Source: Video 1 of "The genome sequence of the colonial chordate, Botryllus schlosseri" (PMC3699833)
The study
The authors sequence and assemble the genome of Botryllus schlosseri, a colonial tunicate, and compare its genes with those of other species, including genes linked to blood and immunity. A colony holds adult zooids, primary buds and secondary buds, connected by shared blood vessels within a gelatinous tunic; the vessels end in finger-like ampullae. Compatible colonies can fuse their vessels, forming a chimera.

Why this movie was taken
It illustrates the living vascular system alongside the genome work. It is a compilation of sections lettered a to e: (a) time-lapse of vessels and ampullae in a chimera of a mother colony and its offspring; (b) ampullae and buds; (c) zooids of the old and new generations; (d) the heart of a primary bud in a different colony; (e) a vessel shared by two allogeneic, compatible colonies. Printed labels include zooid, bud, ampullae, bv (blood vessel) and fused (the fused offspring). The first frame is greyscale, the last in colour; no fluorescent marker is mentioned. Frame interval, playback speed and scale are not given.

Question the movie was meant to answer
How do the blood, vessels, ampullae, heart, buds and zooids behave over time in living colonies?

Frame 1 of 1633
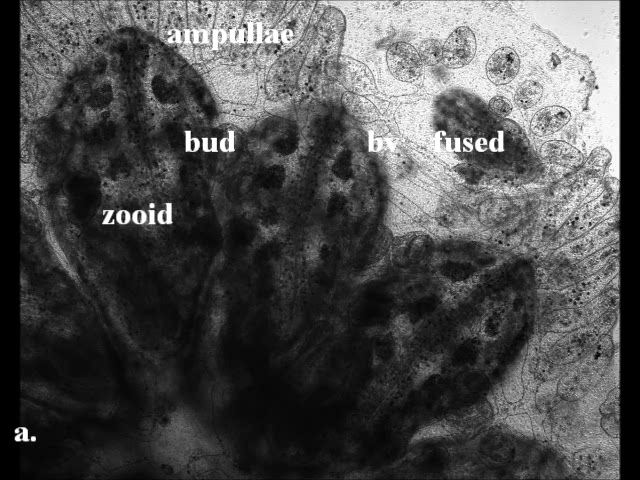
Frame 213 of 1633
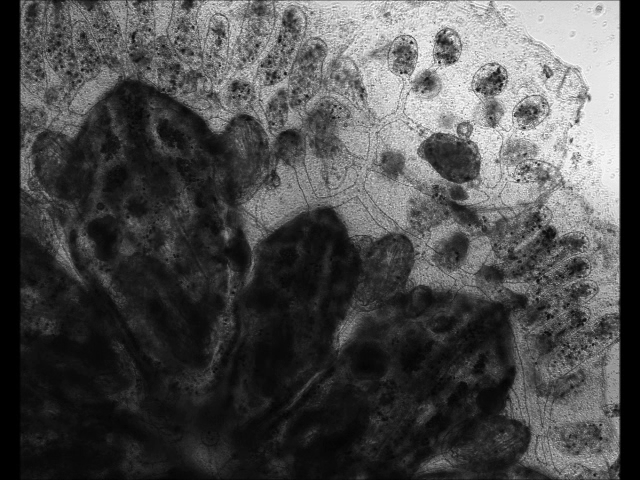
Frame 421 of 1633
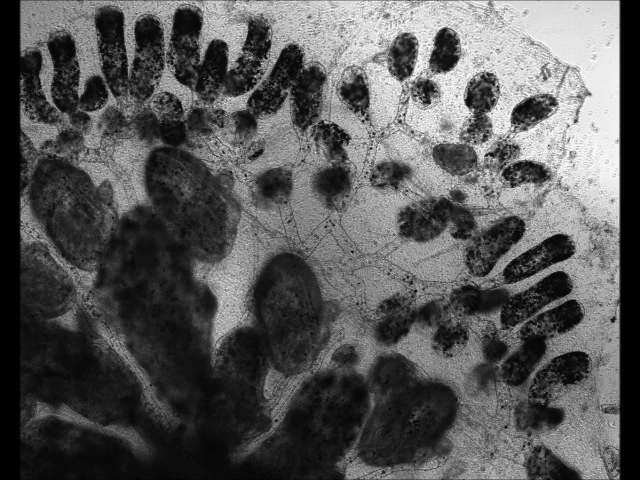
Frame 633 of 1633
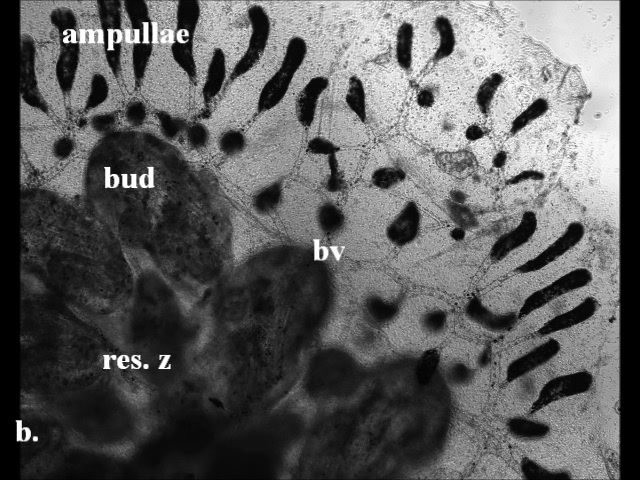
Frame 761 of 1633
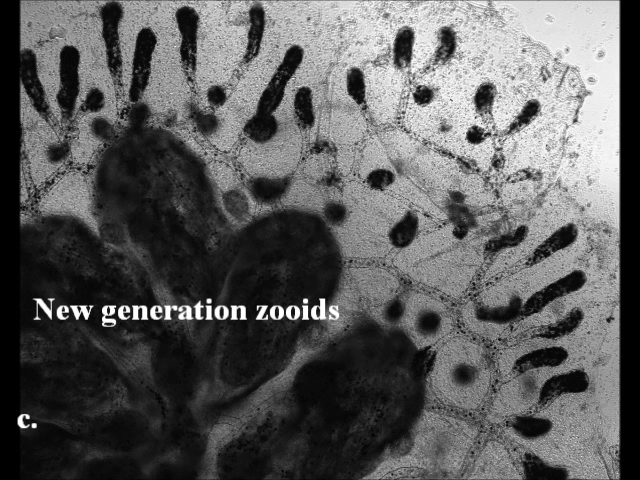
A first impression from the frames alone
The offspring collapses before the mother's adults, and its putative bud shrinks instead of taking over. Seen: the offspring's zooid is already compact at 47-94, while the mother's three adults are still broad. The ring-like vesicle is clear at 47-234, looks smaller at 280-327, and is no longer evident by 420, while the mother's buds grow strongly. Established: takeover normally pairs adult regression with bud growth, and one partner's zooids can be resorbed in fused chimeras. Inference: the offspring enters regression first but its next generation aborts, so resorption may act through bud failure rather than attack on adults.

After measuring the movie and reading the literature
Fused offspring regresses first and loses its bud
In one film of a sea squirt colony fused with its offspring, the offspring's body shrinks before the three visible adults of the mother and its small presumed bud dwindles away, but one of the mother's own small presumed buds is lost too, so the film does not show that the loss is special to the offspring.

Botryllus colonies replace their adults about weekly: adults die back while buds take their place. This single movie shows one mother colony and one fused offspring passing through that takeover. What would decide the cause (an unfused sibling, genotype labels, death and growth markers) is absent, and the one internal control available goes against the first reader's inference.

What was seen is real. The file repeats each image, leaving about 76 time points. The offspring's outline falls from about 7,260 to 2,900 px2 by frame 61, though a label hides part of it. It shrinks before 3 of 3 followable mother adults: middle at 181-232, right at 253-322, left at 313-382. It is not cleared first, however; a pale remnant survives to about frame 750.

The ring on its flank looks like a bud: double wall, folded inner vesicle at first, none of the pigment cells seen in ampullae. It simplifies by frame 181 and narrows from 22-23 to 10-12 px by 391-403. Its wall stays sharp, as do nearby vessels. An ampulla then masks it, so shrinkage is firmer than final disappearance, and an automatic fit gave only a noisy trend.

The inference was that the offspring is resorbed through failure of its bud. Yet a similar ring of about 30 px on the mother's right-hand adult also collapses, to a wrinkled remnant by 292-301 and a stump by 412-442. So 2 of 2 small solitary rings are lost, one in each partner, while 4 of 4 larger mother buds grow. Loss is not shown to be special to the offspring. A reading in which early buds are lost whatever their genotype fits best, at about 45%. It has its own counter-evidence: one bud that grew also began fairly small, a small lobe on a growing bud persisted, and an unidentified 25-30 px body did not shrink. Allogeneic resorption, at about 35%, remains open and may coexist.

The mechanism proposed would not be new. A review of Corey et al. 2016 says a fused partner is usually resorbed around the removal of old zooids, with inflammation preventing its next generation from developing. Bud competition through shared vessels is also published, after surgery. The source paper uses the chimera to show blood flow and normal replacement; its text and the colony figures opened do not mention this sequence.

What remains new is a description of one chimera. Order and shrinkage are seen; bud identity and genotype are inferred; cause is untested. Filming several small fused and unfused offspring, with every bud measured at the start, would separate bud stage from partner identity.

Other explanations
1) Allogeneic resorption of the offspring with its next generation blocked (about 35%). For: a documented fate of semi-compatible partners in which buds fail to develop (PMC8398012); 1 of 1 offspring body and 1 of 1 offspring bud vanish while all followed larger mother buds grow. Against: 1 mother ring is lost too; no marker; time since fusion unknown. It may coexist with the leading explanation. 2) Ordinary takeover of a small oozooid out of phase with the mother, whose bud fails from stress, starvation or poor condition regardless of fusion (about 15%). For: the mother's own adults are staggered. Against: nothing specific; untested without an unfused sibling. 3) The ring is an ampulla, vessel loop or tunic inclusion, or merely passes behind the adjoining ampulla (about 10-15% on identity, overlapping the others). For: the ampulla masks it at about 382-430. Against: double wall, folds, no pigment cells, shrinkage from about frame 190 before contact. 4) The offspring body at frame 1 is two-lobed and may already include a primary bud, making the ring a secondary bud; unresolved.

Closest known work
Nearest: PMC8398012 (opened), a review stating that a fused partner may be resorbed, usually during the programmed removal of old zooids, by an inflammatory process that prevents new zooids developing from buds (citing Corey et al. 2016 PNAS and Rinkevich 1998, neither opened). Same: partner lost with bud failure. Differs: no frame-by-frame mother-offspring case in the passages read. PMC8675491 (opened): competing buds in B. schlosseri after surgery, losers resorbed into vessels. Same: some buds lost while others grow. Differs: single genotype, injury, later stage. PMC2443424 (opened): resorption of one partner in the majority of two-colony laboratory chimeras, with a genetic hierarchy; larvae co-settle with parents. Differs: no bud morphology. PMC4818882 (not opened, abstract only): normal takeover. Left as new: only the descriptive sequence in this one chimera, with a mother ring lost alongside the offspring's.

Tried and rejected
Defocus as the cause of the ring's shrinkage: rejected. Automatic ring fit: noisy, trend only; captured by inner wall, label and ampulla. Offspring hull after frame 110: discarded. A check area series includes a neighbouring dark fragment to about frame 373, so its step at 385 is segmentation. Offspring-specific bud loss: weakened by the mother's lost ring. Strict size rule for bud survival: tested by following the field's other small structures and not upheld. Hours or micrometres: no interval or scale.

